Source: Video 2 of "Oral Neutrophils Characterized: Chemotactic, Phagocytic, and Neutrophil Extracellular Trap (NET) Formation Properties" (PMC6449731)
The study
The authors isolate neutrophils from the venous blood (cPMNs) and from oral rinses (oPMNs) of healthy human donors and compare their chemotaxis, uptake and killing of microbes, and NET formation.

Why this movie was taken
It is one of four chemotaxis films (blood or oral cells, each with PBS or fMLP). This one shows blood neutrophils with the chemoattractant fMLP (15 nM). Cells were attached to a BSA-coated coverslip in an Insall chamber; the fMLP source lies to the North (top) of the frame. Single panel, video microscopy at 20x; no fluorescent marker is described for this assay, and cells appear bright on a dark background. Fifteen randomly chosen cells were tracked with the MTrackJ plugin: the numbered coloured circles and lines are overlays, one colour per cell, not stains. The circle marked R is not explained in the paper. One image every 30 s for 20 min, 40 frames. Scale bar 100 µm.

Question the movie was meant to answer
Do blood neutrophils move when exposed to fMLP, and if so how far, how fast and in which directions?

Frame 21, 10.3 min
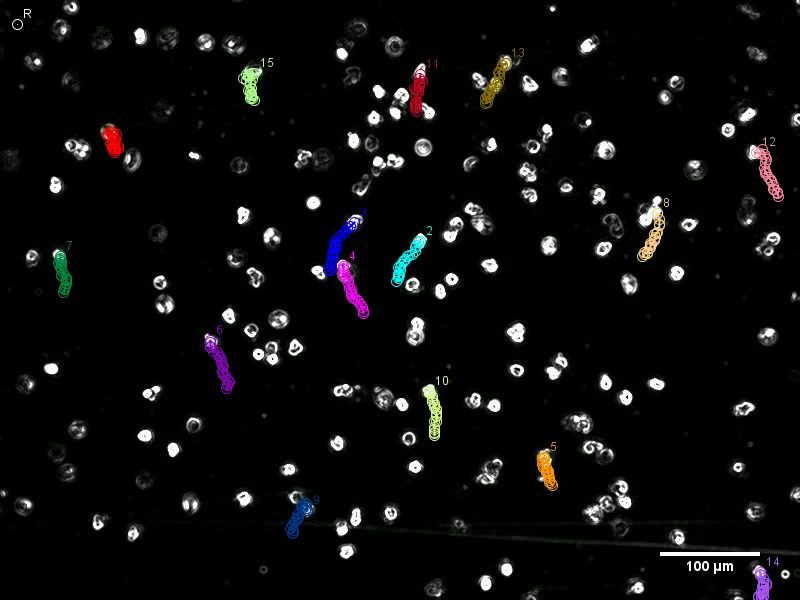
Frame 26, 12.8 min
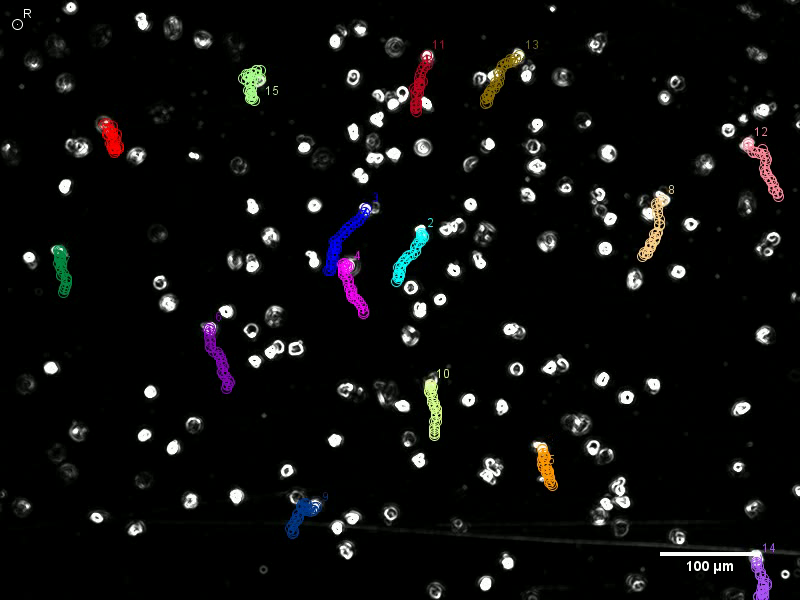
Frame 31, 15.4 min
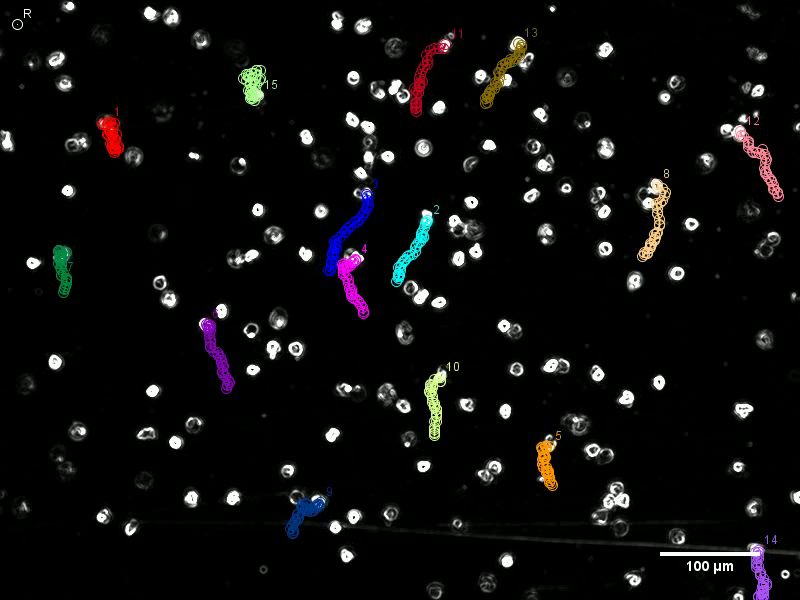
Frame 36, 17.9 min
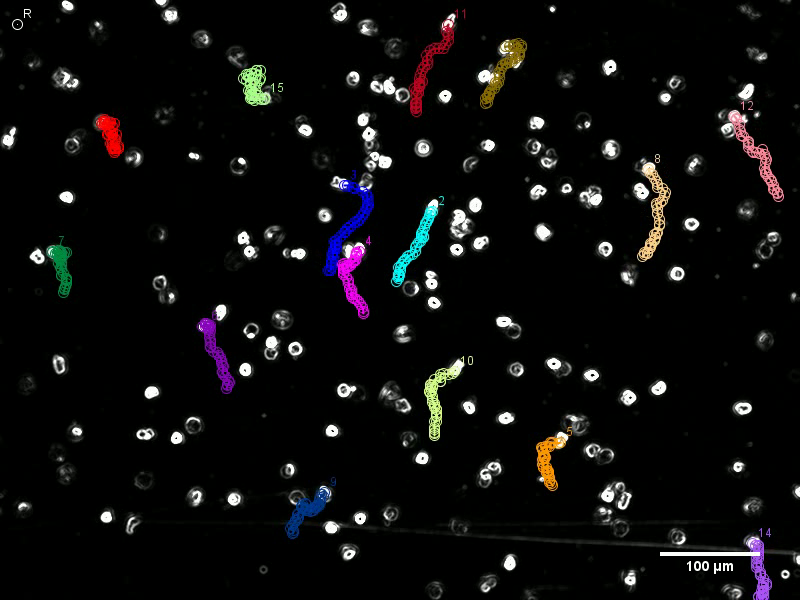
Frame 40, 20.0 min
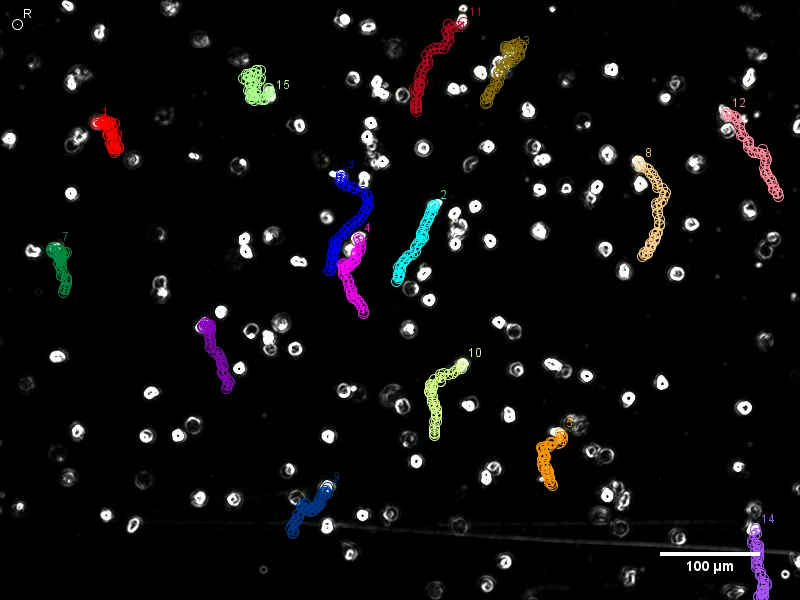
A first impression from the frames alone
Loss of directed migration is regional: the leftmost tracked cells stall or wander while cells further right keep travelling. The notes list the stalls of cells 1, 6 and 7, the looping of cell 15 and the erratic path of cell 9 separately, yet these are the five leftmost tracked cells. In the second half their tracks barely lengthen, loop or turn sideways, while cells 8, 11, 12 and 14 keep extending theirs. A purely cell-by-cell cause such as random front collapse or desensitisation would not predict this. Possible causes (inference) are a gradient or coating that varies across the chamber, or weaker neighbour-to-neighbour relay (for example LTB4) where cells look sparser. With 15 hand-picked tracks it could be chance, and cells 2, 5 and 13 also slow or stray outside this region.

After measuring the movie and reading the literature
Leftmost tracked neutrophils lose direction; region unproven
The five leftmost of 15 hand-tracked neutrophils gained little ground toward the bait in the second half of one film, but the untracked cells show no clear left-right difference, so a zone of failed guidance is neither established nor excluded.

Blood neutrophils crawl toward fMLP and some then lose their way. The first reader noticed that the stallers and loopers among the 15 tracked cells are the leftmost five, and proposed that guidance fails in that region.

What cannot be settled comes first. No second film of blood cells with fMLP is supplied, no dye maps the gradient and no inhibitor tests relay. My own first account, that 15 picked cells clustered by accident, did badly when tested: 15 untracked early movers drawn at random reproduce the tracked gap in about 1% of draws.

The pattern is there. The 5 leftmost cells gained a mean of 6.6 µm northward in the second half, the other 10 gained 35.9 µm (p = 0.001; 0.006 after allowing for the choice of split). Four of five fit; cell 9 kept its northward pace by a crooked route, and cells 5 and 13 on the right also faltered. Drift is about 1.5 px over the film and alike at two positions.

The reader's refuting test, late progress of untracked cells, shows no difference: 50 left tracks at 0.13 and 108 right tracks at 0.19 px per frame. Nor do moving fragments differ in directedness (19 left 0.30, 54 right 0.39). But most untracked cells hardly move: 23% of early fragments are motile, against 87% for tracked cells. Injected deficits show that a loss as large as the tracked one among left movers would almost always be seen, whereas a loss of 0.5 px per frame would be missed about half the time or more.

Cells that moved north early hint at a real trend: late gain rises with x in 42 untracked cells (rho 0.42, p = 0.01), 5 of 15 on the left against 14 of 27 on the right keeping over half their pace (p = 0.34). At the stricter cut-off the counts are 3 of 7 and 9 of 20. The two-group comparison is not significant at any cut-off.

Relay in sparse areas is less likely: density tracks progress in the 15 (rho 0.57) but not in 127 untracked tracks (rho 0.06).

The firmer result is that guidance fades across the whole field: directedness of moving fragments falls from 0.58 to 0.32 (CI of change -0.47 to -0.07), on both sides, and 12 of 15 tracked cells slow northward. Its cause is untested. 

The paper pools tracks at one origin and the passages read do not examine position. An uneven gradient would be a known kind of chamber problem. I put chance at about one half, a lateral difference felt by responsive cells at about one third.

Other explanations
1. Lateral difference in gradient, coating or cells, affecting responsive cells only: about 0.35. For: the tracked pattern; in untracked early movers late gain rises with x (n = 42, rho 0.42, p = 0.01 at cut-off 0.4 px/frame; n = 27, rho 0.40, p = 0.04 at 0.6; without one outlier 0.38 and 0.33, p = 0.01 and 0.10); random draws of 15 of them have a mean gap of 0.56-0.67 in the same direction; 5 of 15 left against 14 of 27 right keep over half their pace (p = 0.34). Pooled with tracked cells, n = 42 at 0.6, rho 0.45, p = 0.003, not independent. Against: two-group tests p = 0.09 with the outlier and 0.16 without at 0.4, larger elsewhere; at 0.6, 3 of 7 left against 9 of 20 right keep going, p = 1.0; no trend in all cells. Cut-offs uncorrected.
2. Weaker LTB4 relay where sparse: about 0.05. For: among 15 tracked cells density at frame 21 correlates with late gain, rho 0.57, p = 0.03; left strips hold 24 and 33 detections against 53, 43 and 39 at frame 40. Against: cells 1, 6 and 9 have 6-7 neighbours, like the rest; 127 untracked tracks rho 0.06, p = 0.53; 42 early movers rho 0.13, p = 0.42. No inhibitor. 
3. Drift: below 0.02; about 1.5 px over the film and alike at two x positions. Focus tilt: about 0.05; some left cells are dim and ring-like, tilt not measured. 
4. Tracking or label error: about 0.03; ring ends sit on cells where viewed.

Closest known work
Nearest for the best rival: PMC3001854 (opened in passages), the Insall chamber paper. Same: this chamber; it says that a variable bridge gap in the older Zigmond chamber gives unpredictable gradient variability, a known kind of cause. Differs: its own gradients were stable to 24 h with fluorescein, cancer cells, no left-right failure in the passages read. 
PMC2858025 (opened in passages): human-picked subsets of cells overestimated migration rates. Same: picked cells depart from the population, as here (87% against 23% motile). Differs: pancreatic cancer cells, no chemotaxis or position. 
PMC4340045 (opened in passages): same laboratory assay with fMLP, 15 random neutrophils, 40 frames, whole-course averages; no position analysis in the passages read. 
PMC4711796 (listing only, not opened): LTB4 release by exosomes during neutrophil chemotaxis. 
Left as new: only the suggestion that late guidance loss may be lateral in one film.

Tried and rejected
All untracked cells, 160-px strips, motile fragments, early movers at several cut-offs, density, y-position, split-search permutation and control films. Added in the recheck: power by injection, random draws of 15, clustered fade test, drift. The random-draw test made me drop 'mostly sampling' from the title and lower chance from 0.7 to 0.5. Comparing the all-cell CI directly with 1.54 px/frame, as I first did, was unfair because most untracked cells are immobile; dropped. Failed first fits of cells 3 and 8. One script crashed and was rerun. Fast autotracks can break, leaving few untracked movers on the left (7 to 15 depending on cut-off).

